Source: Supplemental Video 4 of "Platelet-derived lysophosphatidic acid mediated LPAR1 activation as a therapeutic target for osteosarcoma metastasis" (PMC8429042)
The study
The authors work with human osteosarcoma cell lines, human platelets and mouse models. They ask how molecules released by platelets, including the lipid LPA, affect the behaviour of osteosarcoma cells, and what role the LPA receptor LPAR1 plays.

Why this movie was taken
It belongs to a set of four time-lapse movies of two osteosarcoma lines, MG-63 and HuO9, each given either 100 nM LPA or PBS. This one is HuO9 cells treated with PBS, the vehicle control for the HuO9 + LPA movie. It is a single greyscale transmitted-light field (phase-contrast in appearance) of living cells in culture, with no fluorescent marker. The printed clock runs from 0:00 to 3:40, most likely hours:minutes, with about 45 distinct frames, so roughly 5 min apart. No scale bar is visible in the frames seen. Whether PBS was added before or at the first frame is not stated.

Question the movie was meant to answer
How do the shape, cell edges and movement of HuO9 cells behave over this period without added LPA, as a comparison for LPA-treated cells?

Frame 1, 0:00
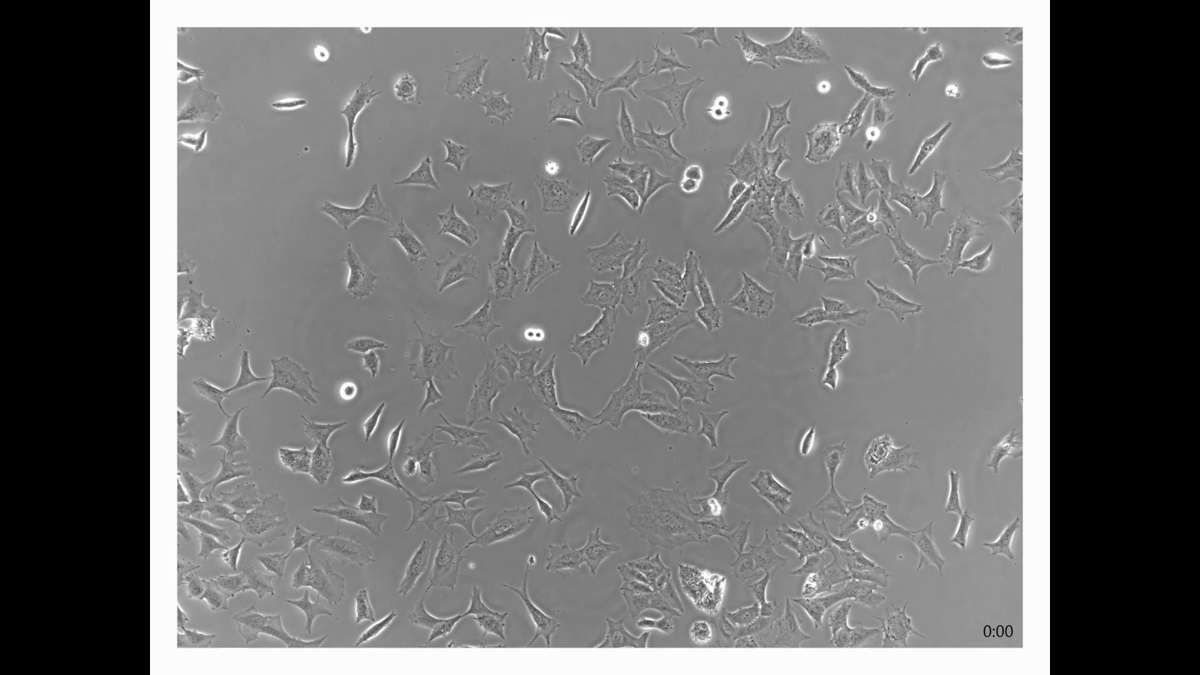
HuO9 cells are human osteosarcoma cells, mesenchymal tumour cells that grip the dish through integrin adhesions and set their shape by balancing two actin systems: branched actin that pushes the edge out as lamellipodia, and actomyosin bundles that pull it in. In other cells, LPA binding to G-protein-coupled receptors such as LPAR1 activates Rho-family GTPases and shifts that balance, driving contraction, ruffling or migration. These cells receive only PBS, so the movie probes how much they reshape and move without added LPA. Any serum or LPA they make themselves could still contribute; the culture medium is not stated.

At the start most cells are well attached and spread thin, giving low phase contrast. Many are polygonal or stellate, with edges curving inward between pointed corners, the form expected when tension is held between discrete adhesions. Few show a broad, fan-shaped leading edge, so strong polarity is not obvious. Narrow, phase-bright spindles are thicker and less spread. Cells sit singly or in loose patches with open substrate between them, leaving room to migrate. A few are round and bright, some paired; these may be dividing, poorly attached or dying, which one frame cannot settle. Nor can it show movement, so this is the baseline.

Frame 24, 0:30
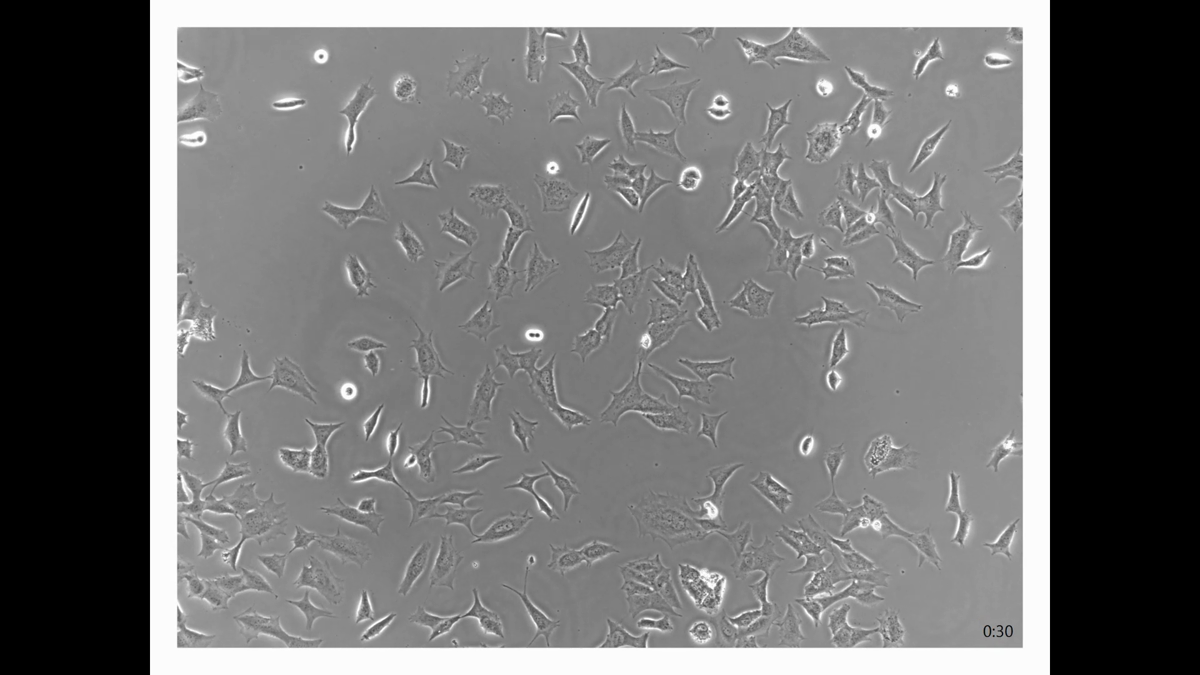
Several HuO9 cells pull in their margins over this half hour while barely changing position, so contraction outweighs protrusion in them even without added LPA. In one neighbouring pair left of centre, the lower cell collapses from a small stellate form into a narrow, phase-bright spindle mostly within the first 10 to 15 minutes. The broad cell above it narrows more gradually, leaving a thin process stretched back to the substrate. A nearby isolated cell also loses its spread border. Probably actomyosin tension is drawing the edge inward as weaker adhesions release, while the surviving adhesions hold the fine tethers.

Many neighbours keep nearly the same outline, so this is not a uniform collapse. Handling, a medium change or cooling could cause early retraction in a vehicle control, but basal contractility would also fit. One cell of a pair toward the right edge has become compact and bright, either entering mitosis or losing attachment; the frames cannot yet separate these.

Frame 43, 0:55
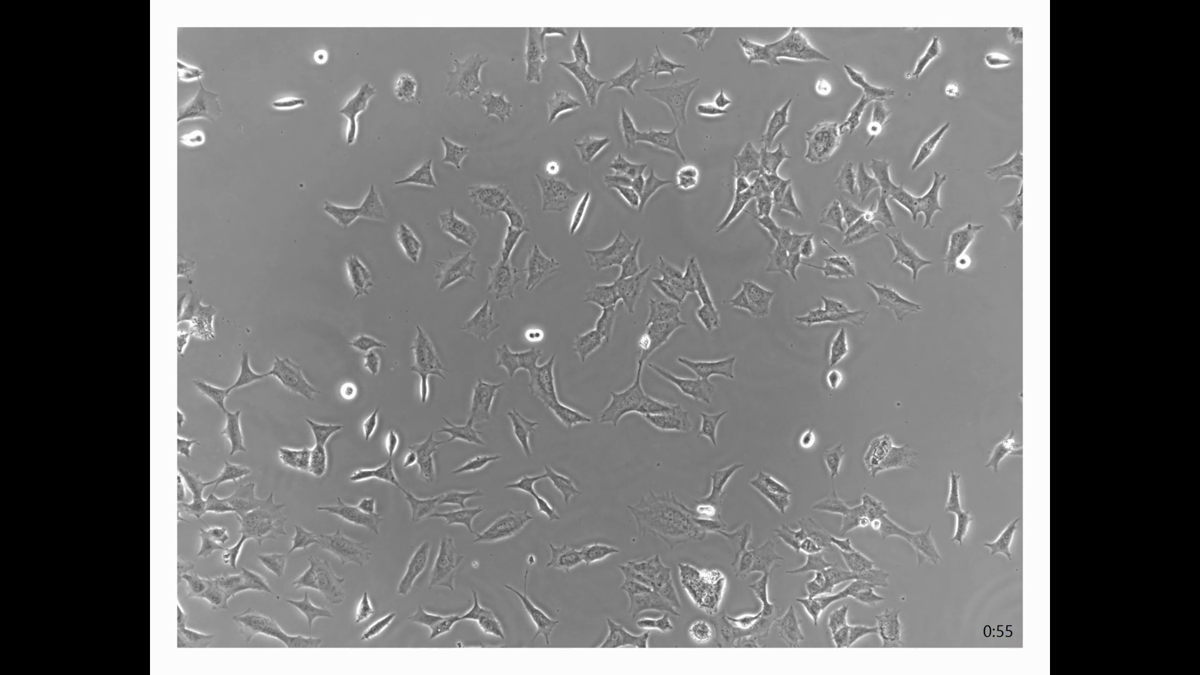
One HuO9 cell rounds up and another pair spreads, while most neighbours keep their outlines and positions, so shape change without added LPA is still a matter of individual cells. In the pair near the right edge, the lower cell stays a phase-bright spindle until about 0:40, then pulls in its long end and becomes a bright sphere against its spread partner by 0:50 to 0:55. Adhesion loss with cortical actomyosin tension would do this. Rounding for mitosis is plausible, but detachment or early death is not excluded without visible chromosomes or division; in other cells, rounding after partial adhesion loss superficially resembles mitotic rounding (PMC10165398).

Near the top, two compact, bright cells lying together do the reverse: the lower flattens into a spindle by about 0:40, and the upper becomes angular more slowly. They are probably daughters re-adhering after division, though the division itself was not seen. Left of centre, the narrowed cell loses one of its two upper processes by about 0:40 but keeps the other, so adhesions are being released one at a time.

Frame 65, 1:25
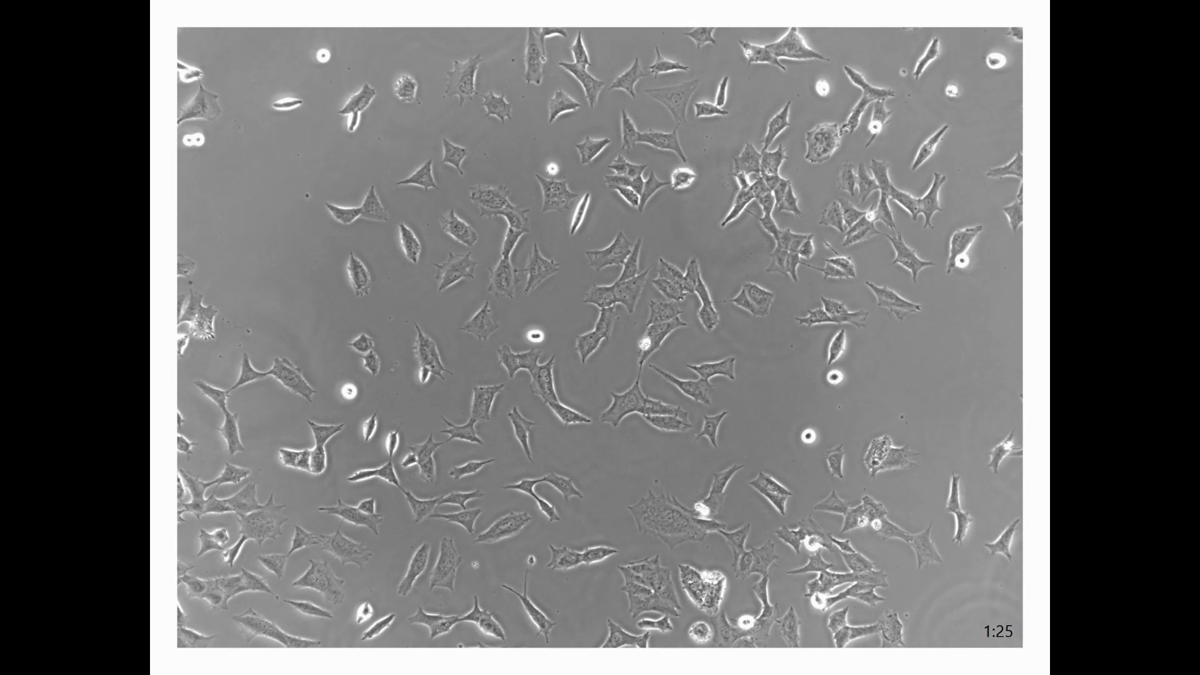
Rounding is now the commonest marked change in these HuO9 cells, while most spread neighbours hold their positions and outlines. Two small, bright cells in the open area right of centre lose their pointed ends and become smooth spheres by about 1:20, and a cell near the upper right corner also rounds. In the crowded lower right, two more become bright and compact from about 1:05, and a third near the bottom edge is round by the same time. Adhesion release with rising cortical tension would explain this; entry into mitosis and detachment or early death both remain possible. The sphere near the right edge noted earlier is still undivided.

At the upper left edge, a bright body becomes two touching round bodies by 1:10 to 1:20. Two cells were already joined there in a T shape at the start, and one dark, rounded core was present before the second appeared, so two neighbours rounding one after the other fits better than cytokinesis. The probable daughters near the top keep re-adhering: one stretches into a spindle and the other becomes angular, supporting that reading. Left of centre, the narrow lower cell shortens further, so basal contraction continues without added LPA and with little migration.

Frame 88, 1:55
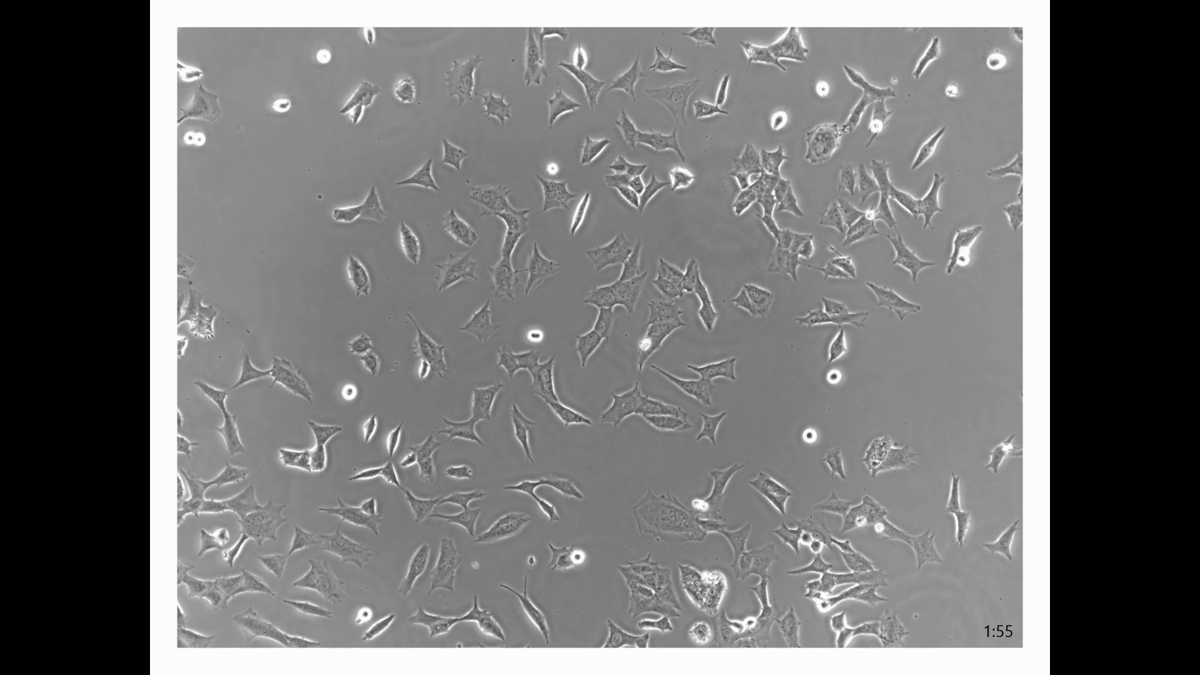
Several rounded HuO9 cells now complete division, so much of the earlier rounding was mitotic. In the crowded lower right, one bright cell elongates by about 1:35 and resolves into two compact bodies by 1:45. The cell just below it follows more slowly, and a third near the bottom edge becomes a doublet from about 1:35. All three had rounded around 1:05, so rounding to division took roughly half an hour to 50 minutes, reasonable for mitosis. The sphere against its partner near the right edge also elongates at 1:40 and shows two cores by 1:45, some 50 minutes after rounding, which favours mitosis over detachment there. An actomyosin ring probably pinches each cell in two, though no chromosomes are visible.

New cells also round up. In the pair low in the centre, one spindle collapses into a bright sphere between about 1:35 and 1:45, leaving its partner small and spiky. Another cell at the upper right rounds by 1:50 to 1:55. Their fate is open, as is that of the two undivided spheres right of centre. Most spread cells barely move: without added LPA, proliferation continues while migration stays low.

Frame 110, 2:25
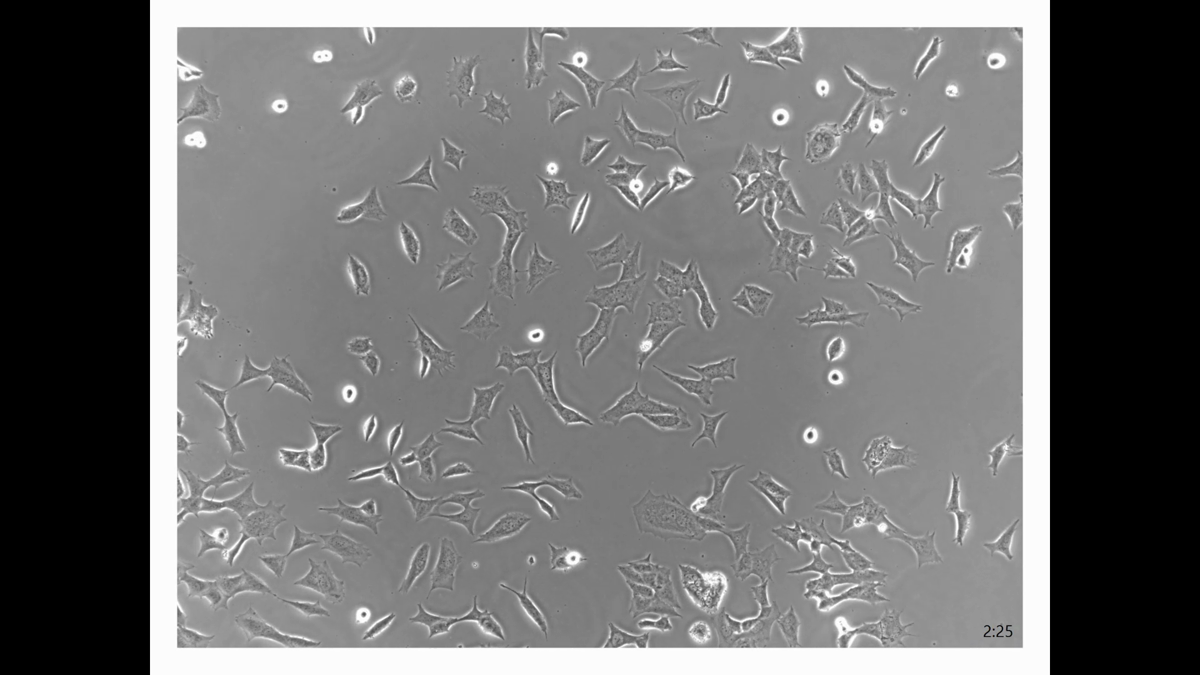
HuO9 cells are now running both ends of the mitotic shape cycle at once: some round up or divide while recent daughters flatten again. Near the top left, a sphere that has been round since the start becomes two equal, touching bodies by 2:15, consistent with cytokinesis. In the round pair at the upper left edge, one member splits in two at about 2:20 while the other stays round, giving three bodies; this fits the pair being two separate cells rather than fresh daughters. In the crowded lower right, the probable daughters lose their bright, round form and become angular, and the doublet near the bottom edge fades into its neighbours by about 2:10. Integrin adhesions are probably re-forming as cortical tension falls, letting actin protrusion spread the edges.

Meanwhile, a cell in the upper-centre cluster rounds by about 2:10, another near the bottom edge by 2:05, and a bright spindle near the top edge is a sphere by 2:25. A sphere left of centre lengthens around 2:10 to 2:25 without forming two bodies. The two older spheres right of centre remain undivided over an hour after rounding, so mitotic delay or detachment is possible. Most spread cells hold their positions, keeping basal migration low.

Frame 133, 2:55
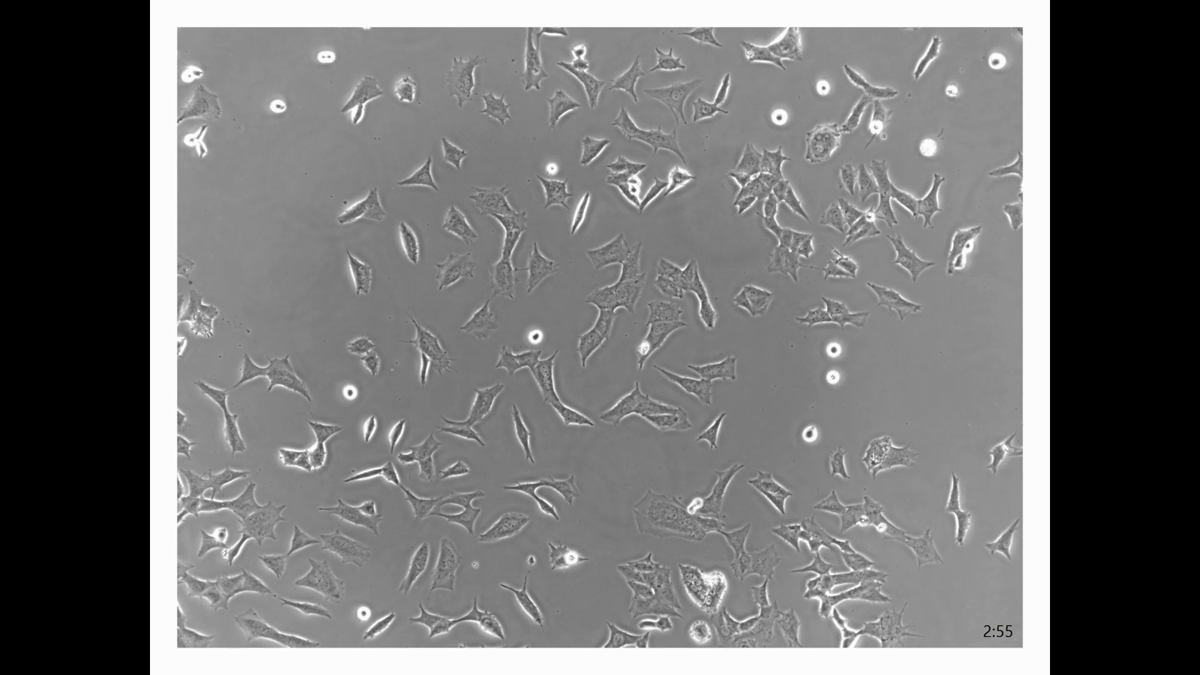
Rounding in these HuO9 cells now takes two visibly different forms. Right of centre, the spindle just above the upper of the two older spheres draws in its tips over about 15 to 20 minutes and is a smooth sphere by 2:45, consistent with an orderly, mitosis-like release of adhesions. At the upper right, another spindle collapses between 2:30 and 2:35 into a rough, bright body trailing a thin fibre. Abrupt adhesion failure, perhaps with blebbing or early death, could explain this, though fast mitotic rounding is not excluded.

Division also continues. A cell near the bottom edge that was round by 2:05 shows two bodies by 2:30, and they flatten by 2:50, a brisk mitosis. The cell in the upper-centre cluster that rounded by 2:10 resolves into two bodies around 2:40, and a sphere near the top becomes a doublet at about the same time. At the upper left edge, the two bodies from the recent split stretch into short spindles by 2:40 while their neighbour stays round. The two older spheres stay undivided after about 95 minutes, so mitotic delay or detachment is more likely than a mitosis of usual length.

A small stellate cell low in the centre narrows, so basal retraction persists, while most spread cells hardly move.

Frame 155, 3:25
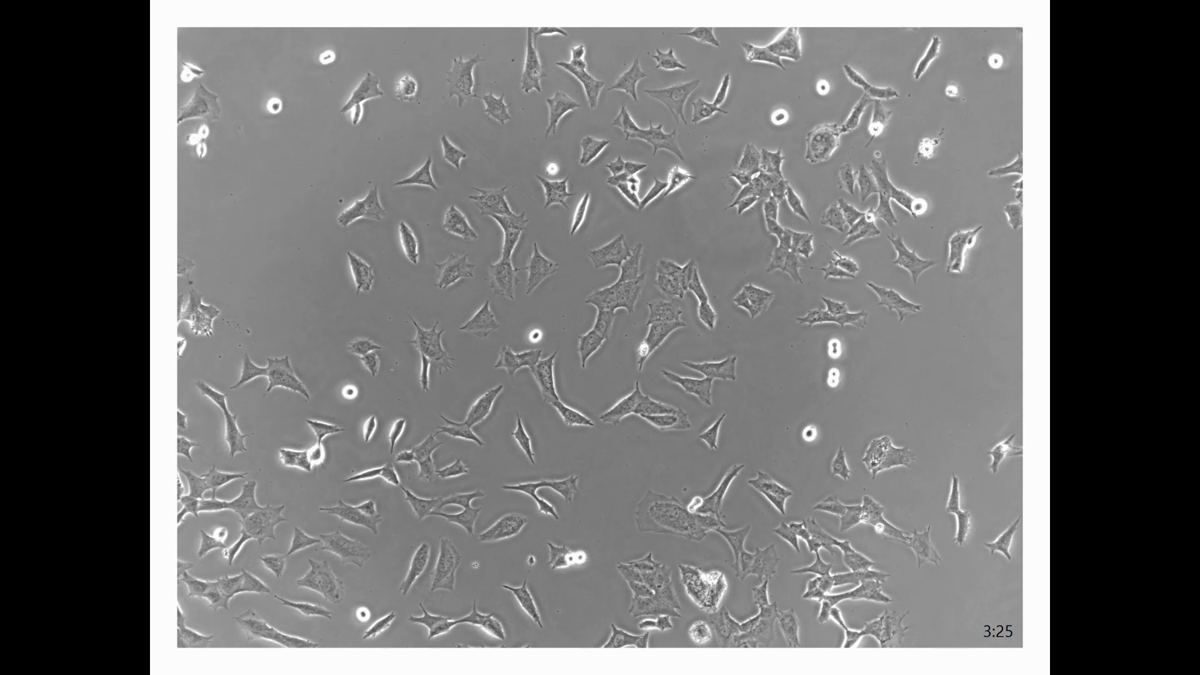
Two of the three HuO9 spheres now standing right of centre divide, so those two were in mitosis, but of very different length. The middle one, round since about 1:20, lengthens at 3:10 and is a doublet by 3:15, nearly two hours after rounding. The uppermost, the spindle that rounded only by 2:45, divides by 3:25, about 40 minutes later. The lowest, also round since about 1:20, is still single, so arrest, delay or detachment all remain possible for it. The sphere in the low-centre pair elongates from about 3:05 and is two bodies by 3:15 to 3:20, roughly 90 minutes after it rounded. Chromosome misalignment may prolong the spindle checkpoint in some of these tumour cells, though chromosomes are not visible.

At the upper right, the body that collapsed abruptly turns irregular and knobbly from about 3:15, which supports blebbing and probable death rather than mitosis. Nearby, a spread cell at the edge of a cluster draws in its arms from 3:10 and is a smooth sphere by 3:20, more like mitotic entry. Most spread neighbours barely move, so without added LPA the large shape changes mainly accompany rounding and division, not migration.

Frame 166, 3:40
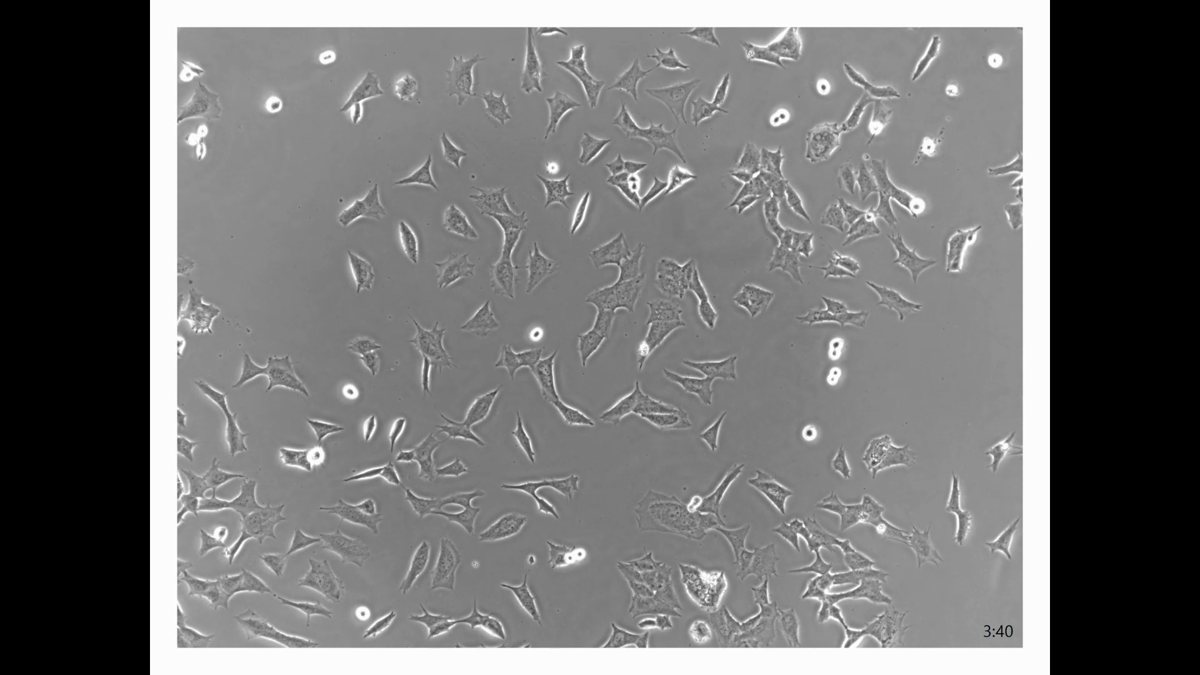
HuO9 cells finish the movie still dividing, with little directed movement. At the upper right, an oval, phase-bright cell lengthens and is two touching bodies by 3:30, about 95 minutes after it rounded, consistent with cytokinesis. The pairs formed right of centre and in the low centre stay compact and bright, so their probable daughters have not yet re-spread. Cortical tension probably remains high before integrin adhesions rebuild.

The abruptly collapsed cell at the upper right becomes more compact, with beaded thin strands still reaching out to the substrate. These are probably retraction fibres from its former spread shape. Dying remains likely but unproven without a death marker. At the lower left, one cell of a small cluster finishes drawing in its margin and is a smooth sphere by about 3:35, still tied by a thinning strand to the triangular cell above it, so new rounding continues to the end.

Most spread cells keep their outlines and places. Over 3 h 40 min without added LPA, these cells show low basal migration, scattered retraction and active rounding and division, the background against which the LPA movie should be read.

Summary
HuO9 cells hold their shape by balancing actin protrusion against actomyosin tension at integrin adhesions. In PBS, most remain polygonal, stellate or spindle-shaped and keep nearly the same places from 0:00 to 3:40; tracked spread cells end typically less than a tenth of a cell length from where they began. Retraction outweighs protrusion at first: the area covered by cells falls by about a tenth in the first hour, then holds steady as edge gains and losses balance.

The largest changes accompany rounding and division. Fully round, bright bodies rise from about 5 to about 12 by 2:00. Doublets from rounded cells form from about 1:35, and the first probable daughters flatten by 2:25. Adhesion release and cortical tension probably drive rounding, and new adhesions allow respreading. At the upper left edge, two neighbouring cells round separately by 1:20 and only one divides, at 2:20. One upper-right cell collapses abruptly at 2:30–2:35 and ends knobbly with beaded strands, so it is probably dying.

Of three spheres right of centre at 2:55, the middle one divides at 3:15 after nearly two hours, the uppermost at 3:25 after about 40 minutes, and the lowest, round since about 1:20, is still undivided at 3:40.

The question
Without added LPA, most HuO9 cells keep their places, show few broad leading edges, and change shape mainly by local retraction or by rounding and respreading around division. The movie answers this clearly as a description of one control field: comparing 0:00, 0:55, 1:55, 2:55 and 3:40 shows the same cells in nearly the same positions. As a comparison it needs its partner. In the matching HuO9 + LPA field, cell edges are busier, with about 11% of the covered area gained or lost per 5 min against about 5% here, yet net displacement of tracked spread cells is similarly small. LPA may therefore raise edge turnover more than net travel over this time. This rests on one field each, with different starting numbers of round cells, and tracking favours cells that keep their texture. Serum and self-made LPA are unknown, fine ruffling could be missed, and neither movie tests LPAR1.

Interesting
1. Rounding lasts very different times before division: about 25–30 minutes near the bottom edge, nearly two hours right of centre, and over two hours near the top left. Several spheres stay undivided; one left of centre lengthens around 2:10–2:25 and then returns to a sphere. Checkpoint delay is possible, but detachment could explain the undivided ones. I am fairly sure of the variation, not its cause. Imaging H2B-fluorescent cells, with and without an Mps1 inhibitor, would test it.

2. Two doublets present at 0:00 come to look like one body. In a central round pair the two dark cores draw together and appear single by about 2:45; a rougher pair in the upper centre loses its cleft by about 1:10 and spreads as one angular body. Cytokinesis failure could produce a binucleate cell, but one daughter may simply lie above the other. My confidence is low. Membrane and nuclear labels with z-stacks would decide.

3. Cell-covered area falls early and does not recover overall, although some cells, such as the narrowed pair left of centre, re-extend after about 2:00. The HuO9 + LPA field also loses area, mostly in its first 10 minutes, so early retraction is not peculiar to PBS; an MG-63 PBS field instead gains area steadily. Handling or temperature, missing serum signals, or basal Rho–ROCK contractility in this line could explain it. I am moderately sure of the trend. Measuring cell area after a longer equilibration, with serum or a ROCK inhibitor added, would separate these.

